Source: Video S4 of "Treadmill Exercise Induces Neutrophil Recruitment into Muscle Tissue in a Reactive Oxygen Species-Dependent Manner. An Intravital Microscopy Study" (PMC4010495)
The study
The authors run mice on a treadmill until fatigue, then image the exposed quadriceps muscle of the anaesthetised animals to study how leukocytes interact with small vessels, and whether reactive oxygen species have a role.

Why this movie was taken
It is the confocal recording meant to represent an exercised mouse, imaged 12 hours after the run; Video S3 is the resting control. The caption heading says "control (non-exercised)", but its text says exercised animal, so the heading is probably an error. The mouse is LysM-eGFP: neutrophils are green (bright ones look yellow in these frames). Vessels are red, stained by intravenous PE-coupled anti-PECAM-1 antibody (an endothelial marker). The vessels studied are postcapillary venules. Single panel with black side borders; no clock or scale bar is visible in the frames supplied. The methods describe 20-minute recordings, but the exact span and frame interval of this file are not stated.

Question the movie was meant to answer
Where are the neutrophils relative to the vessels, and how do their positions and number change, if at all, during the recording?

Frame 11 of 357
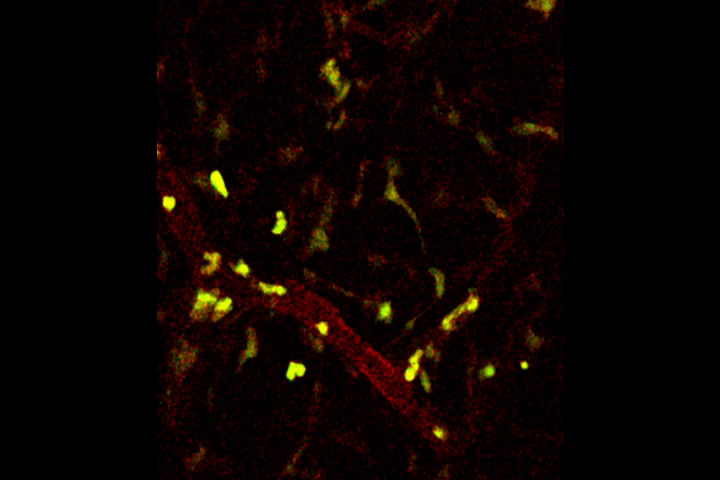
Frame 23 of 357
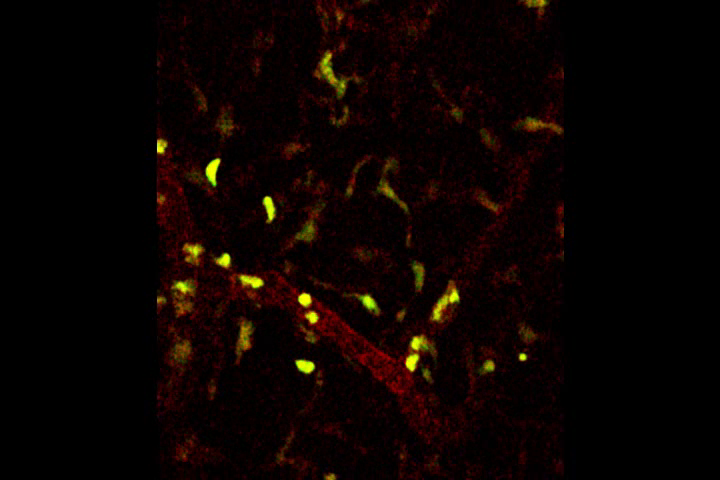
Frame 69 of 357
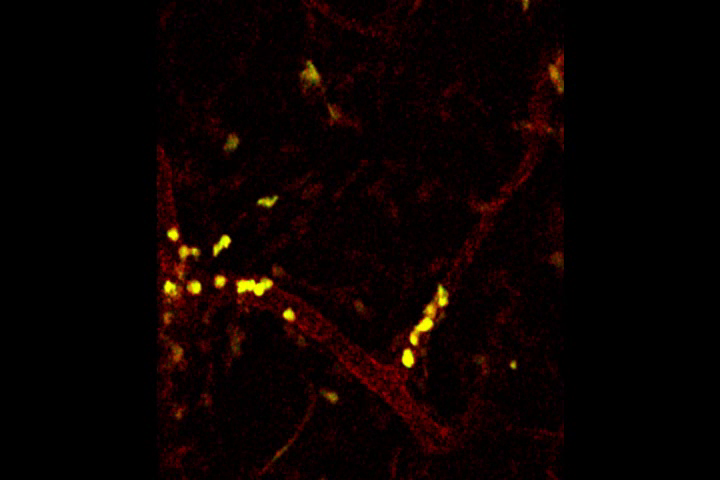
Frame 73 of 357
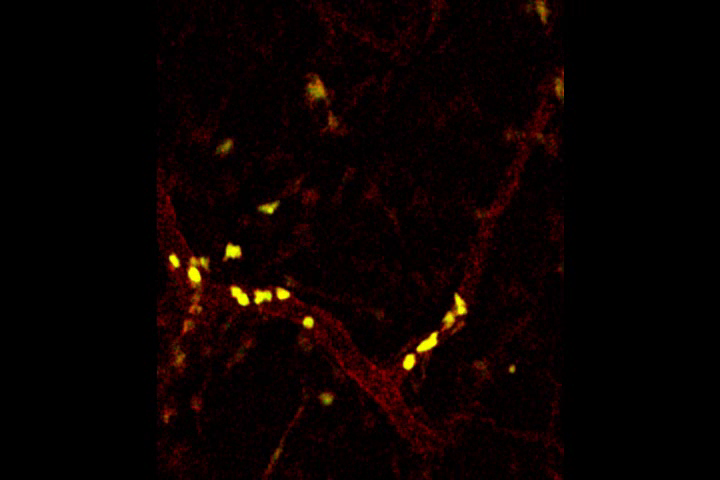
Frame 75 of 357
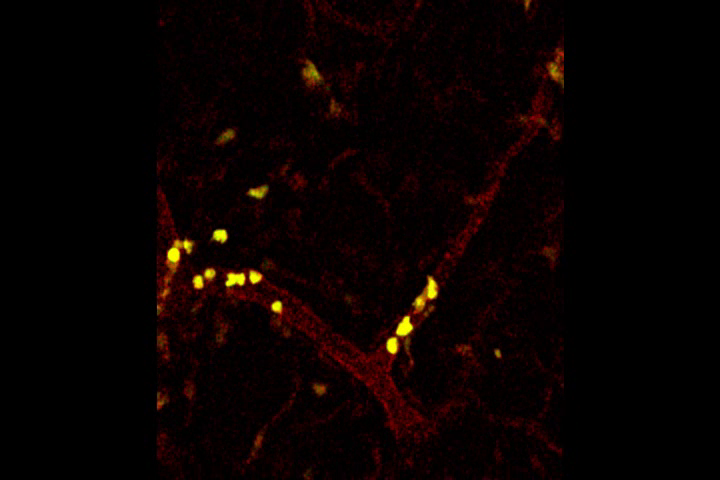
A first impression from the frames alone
One extravascular LysM-positive cell appears to travel to the venule, pass over, under or through it, and emerge on the other side. Seen: the compact cell below the venule at frame 11 closes on the branch mouth through frames 31, 61, 82, 102 and 122. It touches the wall near frame 130 and overlaps the labelled vessel at frames 140-153. A similarly dim cell lies at the opposite wall at frame 183, then moves progressively into the crotch (203, 224, 241) and on toward the venule's bend (about 261-285). Relative to the long-held mouth cell, the positions before and after the overlap form a fairly smooth path at similar speed. Inference: this is probably one persistently migrating cell, and the track is not distinguishable around frames 160-173. Passing just above or below the venule is the simplest reading, since it stays dim while blood-borne cells there are bright. Entry into the lumen and re-exit is less likely but would be remarkable. The notes recorded only its approach to the wall. If it is one cell, the venule is neither its target nor a barrier, and its guidance cue lies beyond the vessel or along its path.

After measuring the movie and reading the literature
One tissue white cell crosses a venule's outline
In one exercised mouse's muscle, one fluorescent white cell already outside the blood vessels crawled up to a small vein, crossed its outline without stopping and came out on the other side, most likely passing over or under the vein, although the recording cannot show depth.

What could not be tested comes first. The movie is a single optical plane without a luminal dye, so it cannot show whether the cell went over, under or within the wall. There is one cell, one crossing and one exercised mouse, with no second exercised confocal movie to repeat it.

Within those limits the observation holds. A LysM-positive cell below the venule approaches from frame 11, overlaps the vessel label at 136-152, is lost at 154-172, is seen over the vessel again at 174-176, and moves into the crotch by 211. After tissue drift was removed, the approach extrapolates to within 4-8 px of where the cell reappears, and a kymograph shows a single streak with one break. Speed is similar on both sides but varies, 0.36-1.49 px/frame.

The break is a focus loss: a fixed tissue dot fades and returns with the cell. In 8 of 8 gap frames where the predicted place was not covered, it was dark while a blood-borne cell 10-19 px away was saturated. The cell was therefore probably at a different depth from the blood-borne cells, outside the lumen (inference).

Several things count against a simple reading. In frame 170 alone, an unsaturated body appears near the predicted place and is unexplained. A stationary crotch object and a held bright neutrophil touch the track. The cell reaches 171 grey levels at 181, in a focal setting where vessel label is also strong, so its depth offset is modest and passage within the wall remains possible. It was saturated at 11-31, so the reader's "stays dim" argument fails as stated. I put one cell at 0.88, and over-or-under given that at 0.8.

No cause was tested. This cell did not stop at this wall; whether the venule guided it is unknown. Its later path leads to the same venule's bend, where a second crossing is suggested but confused by another object. Other extravascular movers were not tracked, so no frequency can be given. The resting movie shows no crossing by eye, a weak negative.

The paper counts cells inside and outside venules once a minute and plots numbers only. The nearest opened paper shows persistent migration of LysM-eGFP neutrophils in infected tissue; abluminal crawling and return to the blood are also known. What remains is one example of ordinary interstitial migration, of low interest.

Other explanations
1) Two cells: one stops at the near wall or leaves, another emerges. For: blind interval, crotch object, body at frame 170. Against: at 174-176 the body is mid-vessel near the extrapolated place; no body remains at the near wall; the crotch object is stationary. With rival 3, about 0.12.
2) Same cell enters the lumen and re-exits, or passes inside the wall. For: overlap with label, no z data, bright at 181. Against: dark in 8 of 8 uncovered gap frames while blood-borne cells were saturated, no downstream sweep. Full lumen transit about 0.04; within-wall about 0.13.
3) The exiting cell newly left the blood from the mouth. For: it abuts the held cell at 174-189, and that cell is gone at 191. Against: the dimmer body is already separate at 174 and followed continuously.
4) Drift or refocus artefact. Against: displacement remains after registration. Refocus explains the gap and brightness only.

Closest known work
Nearest opened: PMC2645696 (passages), LysM-eGFP neutrophils migrating persistently through infected footpad tissue at about 8 um/min with labelled vessels in view. Same: persistent extravascular migration. Differs: infection; vessel crossing not described in the passages read. What is left as new: only one instance in exercised quadriceps of such a cell crossing a venule's outline.
PMC9038224 (abstract passage): neutrophils in tissue do not follow predetermined paths; such bypasses are expected.
PMC9672103 (passages): abluminal crawling along pericytes after leaving the blood; here the cell arrives from tissue.
PMC4504024 (passages): return to the lumen, shown by transverse sections; no return seen here.
PMC8167051 (abstract listing only, not opened): neutrophils go round focal adhesions beneath endothelium; smaller scale.
Six searches found no report of the specific event; titles and abstracts only.

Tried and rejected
Whole-frame phase correlation under-corrected drift; replaced by rolling template matching. Automatic tracking jumped to lumen cells after 152 and to the crotch object at 189-193, so waypoints were checked by eye and kymograph. Red:green ratio (1.0-1.9, overlapping throughout) and vessel width by focal plane were uninformative. Brightness relative to the fixed dot was too variable. Speed in um/min not given: no pixel size or frame interval. Other moving extravascular cells are visible at upper left; none was seen by eye to cross the venule, but they were not tracked, so no crossing frequency is given. "Same speed" was narrowed to "similar speed", and probabilities lowered for frame 170 and for brightness at 181.

